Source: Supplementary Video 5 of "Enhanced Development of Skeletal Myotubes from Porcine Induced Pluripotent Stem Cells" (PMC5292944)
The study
The authors steer pig induced pluripotent stem cells towards skeletal muscle in culture, using the GSK3B inhibitor CHIR99021, the DNA methylation inhibitor 5-aza-cytidine and an introduced, estradiol-activated MYOD1 (MyoDER), and then test the physiology of the resulting myotubes.

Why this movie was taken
It is one of several calcium recordings made under different conditions; here the stimulus is acetylcholine, a native agonist of skeletal muscle contraction, perfused over mechanically quiescent myotubes (100 nM in the matching figure; day 6 in the video caption, day 7 in the figure legend). Cells on coated glass are loaded with the calcium dye Fluo-4 AM and imaged at room temperature by high-speed confocal microscopy (27.56 frames/s at capture). Single panel, pseudo-coloured: blue is low cytosolic calcium signal, red to white is high. Perfusion was introduced about 1 s after recording began. Shown in real time; the printed clock runs from 0.0 to 58.7 s. No scale bar is visible.

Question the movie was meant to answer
Does cytosolic calcium in these myotubes change after acetylcholine is applied and, if so, when, in which cells and with what time course?

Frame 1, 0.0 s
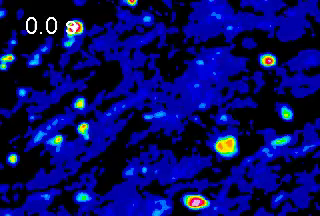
The pig myotubes are at rest, with low cytosolic calcium, just before acetylcholine perfusion begins at about 1 s. They form a layer of long, roughly parallel cells, made when MyoDER-driven myoblasts exit the cell cycle and fuse, and their Fluo-4 signal is low and fairly even along their length. In resting muscle generally, SERCA pumps keep calcium stored in the sarcoplasmic reticulum.

In cultured, nerve-free myotubes, nicotinic receptors are typically spread over the surface. Acetylcholine opens these cation channels and depolarises the membrane; if threshold is reached, sodium channels fire an action potential, the voltage sensor Cav1.1 opens RyR1, and stored calcium floods the cytosol to trigger contraction. A calcium rise here would therefore suggest that the cells have assembled much of this chain, though some calcium can also enter through the receptors themselves.

Scattered compact, rounded bodies already give strong signal. They are probably rounded mononucleated or dying cells with raised calcium or heavy dye loading; Fluo-4 intensity alone cannot separate these, so they should not be counted as responders. The informative change will be a rise in the dim, elongated cells. A single frame cannot show whether any of them are spontaneously active.

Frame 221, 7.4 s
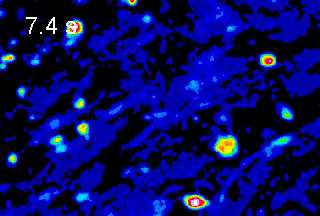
One elongated myotube near the centre fires brief calcium transients while most of the layer rests. It rises at about 0.1, 2.1, 4.2 and 5.9 s. The first transient comes before perfusion starts at about 1 s, so this cell is pacing itself and cannot be counted as recruited by acetylcholine. Nerve-free rat myotubes also fire spontaneous action potentials (PMC5095645). Its intervals stay near 2 s after perfusion begins, so the agonist has not yet visibly changed it; it may not have reached the cell.

Each transient peaks within 0.1 to 0.2 s along the whole visible length and is nearly gone in about a second. That suits a membrane action potential releasing stored calcium through RyR1, with clearance probably by SERCA, although a fast internal wave is not excluded. Myotubes clear calcium slowly: in human cells after a brief tetanus, the decay time constant was about 0.9 s, against 0.15 s in adult fibres (PMC4545874).

A small cell beside a rounded body at the left rises at 5.8 s and is fading by 7.4 s. It is the first quiet cell to fire clearly after perfusion began. Most bright rounded bodies barely change, supporting their exclusion as responders.

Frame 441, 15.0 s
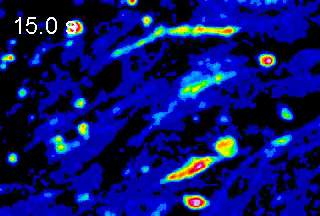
The myotubes now change in two ways: the self-pacing central strand speeds up, and quiet cells begin to fire. That strand's intervals shorten from about 2 s to about 0.8 s (transients at 8.2, 9.7, 11.1, 12.0, 12.8, 13.5 and 14.3 s). A steady depolarisation by acetylcholine would do this, by bringing the membrane back to threshold sooner after each action potential. Its neighbouring strand starts at about 9.5 s on its own timing, so they are probably two adjacent myotubes. The spindle-shaped cell beside the large rounded body switches on within about 0.2 s at 10.0 s, and a long thin myotube lights along its length at 13.3 s and again at 14.7 s.

The spindle cell holds calcium up because its transients come before the last has cleared: it fires again at about 10.9, 11.4 and 11.9 s, falls partly by 13.1 s, and fires again at 13.3 s. This is summation of repeated release, as in an unfused tetanus.

Most neighbours stay low, and activation does not sweep through the layer. The stagger could come from differences in receptor number or excitability, or from uneven arrival of the agonist. The change in rate and the new responders strengthen the case for a drug response, although spontaneous drift in activity is not excluded.

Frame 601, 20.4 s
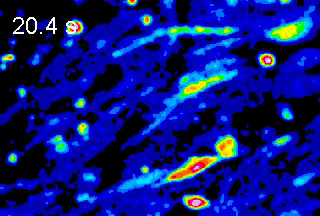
Several myotubes now fire repeatedly, each at its own rate. The long thin myotube fires at about 16.5, 17.7, 18.9 and 19.7 s, close to once a second, and falls back between transients. The spindle cell fires about every 0.6 s and dips without reaching rest, because new release arrives before clearance, probably by SERCA, has finished. The first central strand pauses from about 14.6 to 16.0 s, then resumes at roughly 0.6 to 0.7 s intervals, so its faster rhythm is not perfectly steady.

In the central group, one strand is high alone at 15.9 s, a neighbouring strand joins at 16.7 s, and the first dominates again at 20.4 s. That favours separate, adjacent myotubes.

Recruitment continues: a thin left-hand myotube fires once at 16.5 s, a long one meeting the spindle cell lights along its length at 19.2 s, and a broad upper-right cell rises from 20.1 s. The long cell stays silent through many spindle-cell transients, so contact between cells does not by itself carry excitation across. Different rhythms argue against a perfusion artefact. Lasting acetylcholine depolarisation could drive each cell to fire repeatedly at a rate set by its own excitability, but spontaneous activity remains possible.

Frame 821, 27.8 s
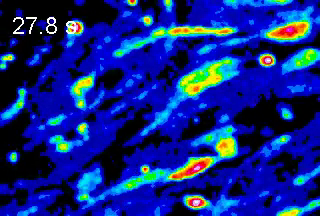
The myotubes are still being recruited, and some fire with clock-like spacing while others stack transients or ramp. The long cell meeting the spindle cell fires along its full length at about 21.8, 24.0 and 26.8 s. Each transient rises within about 0.2 s and takes 1.5 to 2 s to clear, so it returns near rest every time. The spindle cell meanwhile stays high on repeated transients, so the two control calcium separately.

The broad upper-right cell stacks three transients at about 20.1, 21.4 and 22.2 s, each starting before the last has cleared, then rests from about 24.5 s and fires once more at 27.5 s. A thin left-hand myotube fires at 22.5 s and is nearly at rest by 24 s. The first central strand now fires about every 0.5 s, roughly four times its starting rate.

Other cells rise without clear steps. A left-edge cell climbs from about 22.5 to 24.5 s and stays raised, and the cell below the upper-right one climbs gradually to 27.8 s. Small unresolved releases, slow clearance or continuing calcium entry could each explain this. A cell in the left cluster fires at 21.0 s, then builds from about 24 s, and a rounded lower-left cell first rises near 24.7 s. Continued recruitment under acetylcholine supports a drug response, but does not prove it.

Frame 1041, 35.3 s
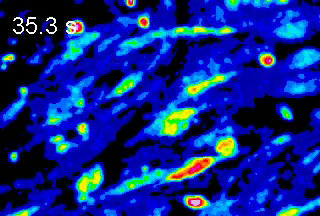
Neighbouring myotubes in the left cluster now fire together, and their activity begins to move the layer. The thin left-hand myotube fires at about 27.8, 29.2, 30.1, 31.6, 32.6 and 34.5 s, and the broader cell beside it rises within about 0.1 s of each one. Such repeated matching is not chance overlap; it suggests electrical coupling, as reported between partly fused rat myotubes in culture (PMC5095645), though the movie does not show the junction. From about 28 s a rounded body at the cluster's lower-left margin shifts towards it, jogging inwards about 0.1 s after each rise. The cells are therefore probably contracting, so calcium is reaching working myofilaments.

Recruitment continues. A two-lobed upper-left cell fires at 28.4 s and again from 31.4 s. A cell below the central group climbs from about 31.5 s and its lower neighbour from about 32.7 s, both high by 35 s. A mid-left cell builds to about 33 s and then holds. Ramps this slow could reflect calcium entry or closely spaced release.

The broad upper-right cell fires at 33.9 s, about 6 s after its last, while the long cell fires at 29.2, 31.2 and 34.3 s. The two central strands keep different rhythms, so they look uncoupled, and the spindle cell stays high beside the cycling long cell.

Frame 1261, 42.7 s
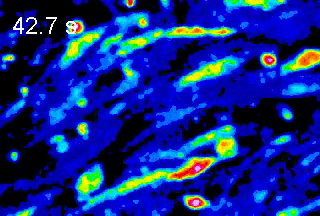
The left cluster now fires as a partly coupled group, while cells elsewhere keep their own time. At 36.1 s the thin left-hand myotube, the broader cell beside it, the branched cell and the cell next to the long thin upper myotube all rise within about 0.1 s. The thin myotube and its broad neighbour match again at 38.7 and 40.3 s, but at 41.8 s the broad cell fires and the thin one does not. Excitation therefore seems to spread between these cells on some beats and fail on others, as weak electrical coupling would allow.

The branched cell sums several rises, is highest near 39.8 s with its long processes lit, and is mostly down by 42.7 s. Rounded bodies at the cluster's margin keep moving inwards, with small jogs just after the cells' transients, so contraction continues.

The two cells below the central group fall by about 38 s, recover by 39.6 s and are low by about 41.6 s. Their earlier ramps were reversible, with clearance probably largely through SERCA. The right-edge cell climbs from about 37 to 42 s and holds, consistent with sustained entry or closely spaced release. The broad cell above it has been quiet since about 36 s, so its roughly 6 s rhythm has stopped. The long cell still fires, at 36.9, 39.8 and 42.0 s. Drug-driven firing remains likely but unproven.

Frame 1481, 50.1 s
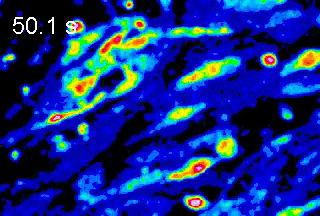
The left cluster settles into a shared rhythm, and several apparent plateaus prove to be rapid firing. The broad left cell fires at about 44.1, 46.0, 47.4, 48.9 and 50.0 s, and the cell next to the long thin upper myotube rises within about 0.2 s on nearly every beat. The thin left-hand myotube, silent since about 41.5 s, rejoins at 48.9 and 50.0 s, most strongly at one swelling. The branched cell falls to a low near 47 s, then steps up to a peak at about 49.2 s. Matching steps across several cells fit electrical coupling with partial transmission.

The right-edge cell and the two-lobed upper-left cell stay high, but both now carry transients about every 0.7 s that do not fully clear. Their sustained calcium is therefore at least partly summed release. The upper cell below the central group rises within about 0.3 s at 44.9 s and stays up, while its lower neighbour remains quiet.

Some cells slow down. The long cell fires at 45.0 and 48.9 s, against about 2.5 s intervals before, and is clearing at 50.1 s. One central strand fires only near 44 and 47.7 s. The lower-left cell holds until 47.5 s, drops within about 0.6 s, fires again at 48.3 s and is low by 50.2 s, so its clearance is not unusually slow. Less frequent firing could reflect receptor desensitisation or sodium channel inactivation.

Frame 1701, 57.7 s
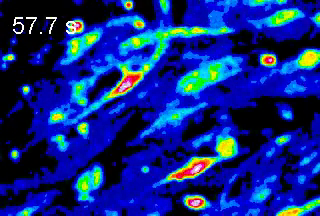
The coupled myotubes now fire as a network reaching beyond the left cluster. The broad left cell fires at about 51.2, 52.3, 52.9, 54.2, 54.8, 55.5 and 56.7 s, so the cluster's low at 53.9 s is only the gap between beats. The thin left-hand myotube follows most of these but misses some. A cell at the upper right, lying just above the broad one that fired earlier, joins weakly at 51.2 and 52.5 s and then strongly at 54.2, 55.5 and 56.7 s, each within about 0.1 s of the left cell. Repeated matching across more than half the field suggests electrical conduction through connected or partly fused myotubes, although the link itself is not visible.

The branched, triangular cell sums rises at about 53.0, 54.3, 54.8, 55.5 and 56.1 s to its highest level, with its long processes lit. Below the central group, the lower cell resumes at 51.2 s with separate transients, while its upper neighbour stays mostly raised until about 56 s. These are two cells with different patterns.

Firing is not kept up everywhere. The long cell fires last at 52.9 s, an upper-left cell has gone quiet by 53.5 s, and the broad upper-right cell has been silent since about 36 s. Stores and pumps still work in the active cells, but some others may be desensitised, inactivated or simply pausing. Without washout or a blocker, these cannot be told apart from spontaneous change.

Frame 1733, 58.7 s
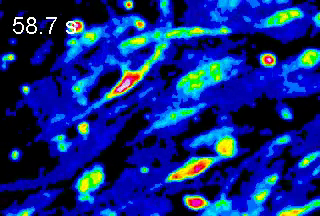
The myotubes end the recording still firing, with transients that rise in 0.1 to 0.2 s and fade over roughly 0.5 to 2 s. At about 58.0 s the broad left cell, the cell next to the long thin upper myotube and the newly active upper-right cell rise together, as on their last several beats, and the triangular cell adds another step. Such speed along whole cells suits action-potential-triggered release, with clearance probably by SERCA, and the repeated matching supports electrical coupling within this network.

The long thin upper myotube and the right-edge cell also rise near 58.0 s, but their rhythms did not follow the network over the preceding seconds, so this is probably coincidence. The upper cell below the central group and the cell beside the large rounded body rise by 58.2 s. The thin left-hand myotube is falling as the network rises, so even connected cells do not follow every beat. Two lower-right myotubes fire together at about 0.85 s intervals, a second, local coupled group.

Calcium activity clearly increased after acetylcholine perfusion: many cells that were silent now fire, and the central strand that was already active fires several times faster than at the start. That fits steady depolarisation by the agonist, but the movie alone cannot prove cause.

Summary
Most of these pig myotubes started with low cytosolic calcium, but one central strand was already firing at 0.1 s, before perfusion at about 1 s. In muscle generally, acetylcholine opens nicotinic channels and depolarises the membrane; Cav1.1 then opens RyR1, releasing stored calcium that SERCA pumps recover. The strand fired about every 2 s until about 8 s, then sped up to about every 0.5 s from 20 s onwards. Quiet cells joined from 5.8 s: a second central strand at 9.5 s, the spindle-shaped cell at 10.0 s, a long thin myotube at 13.3 s, and many more by 35 s. The active area then levelled off.

Transients rose in 0.1 to 0.2 s, which suits electrically triggered release. Several plateaus, including the spindle cell's, were repeated transients that did not fully clear. Left-cluster cells began firing together at about 28 s, and by 54 s an upper-right cell shared their beats. Other cells kept their own rhythms, and a few stopped. Rounded bodies that were bright at the start were not counted as responders.

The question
Partly. Calcium rises in many elongated cells after perfusion began. Responses appear cell by cell over tens of seconds, with no sweep across the field. About a fifth of the field is raised at any one time after 35 s, and about two fifths responds at some point. In the study's caffeine recording about 70% of the field is raised together by 6 s, so acetylcholine acts here more slowly and more selectively. Time courses range from single transients to regular trains, summed plateaus and ramps lasting seconds. Activity continued at 58.7 s.

The movie does not prove that acetylcholine caused this. The baseline lasts only about a second and contains a spontaneous transient, there is no vehicle perfusion, washout or nicotinic blocker, and the study's spontaneous recording shows that such cultures can fire without drug. Fluo-4 intensity also does not give calcium concentration.

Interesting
The calcium transients appear to drive contraction. From about 28 s, rounded bodies at the margins of the left cluster shift inwards, by up to about 3% of the field's width by the end, while bodies elsewhere barely move. One at the lower left jogs inwards about 0.1 s after each rise of a cluster cell, and others follow the two-lobed upper-left cell. Confidence is high that the movement follows calcium, moderate that it is active shortening; test with blebbistatin.

Part of the layer is coupled. Left-cluster cells match on nearly every beat, far above chance, and an upper-right cell matches nine of its last ten. Some neighbours miss beats, and others, such as the two central strands, match no better than chance. Incomplete fusion or gap junctions could explain this; electrical coupling through partial fusion has been proposed for cultured rat myotubes (PMC5095645). In the study's spontaneous recording many cells also pulse together, about every 1.2 s. Confidence is high for the synchrony, low for its route; test with dye transfer and a gap-junction blocker.

The strand that was already active fires about four times faster after perfusion. This is the closest thing to a within-cell control: a steady nicotinic depolarisation would speed its pacing. Confidence is high for the change, moderate for the cause; test with a longer baseline, vehicle, washout and a nicotinic blocker.

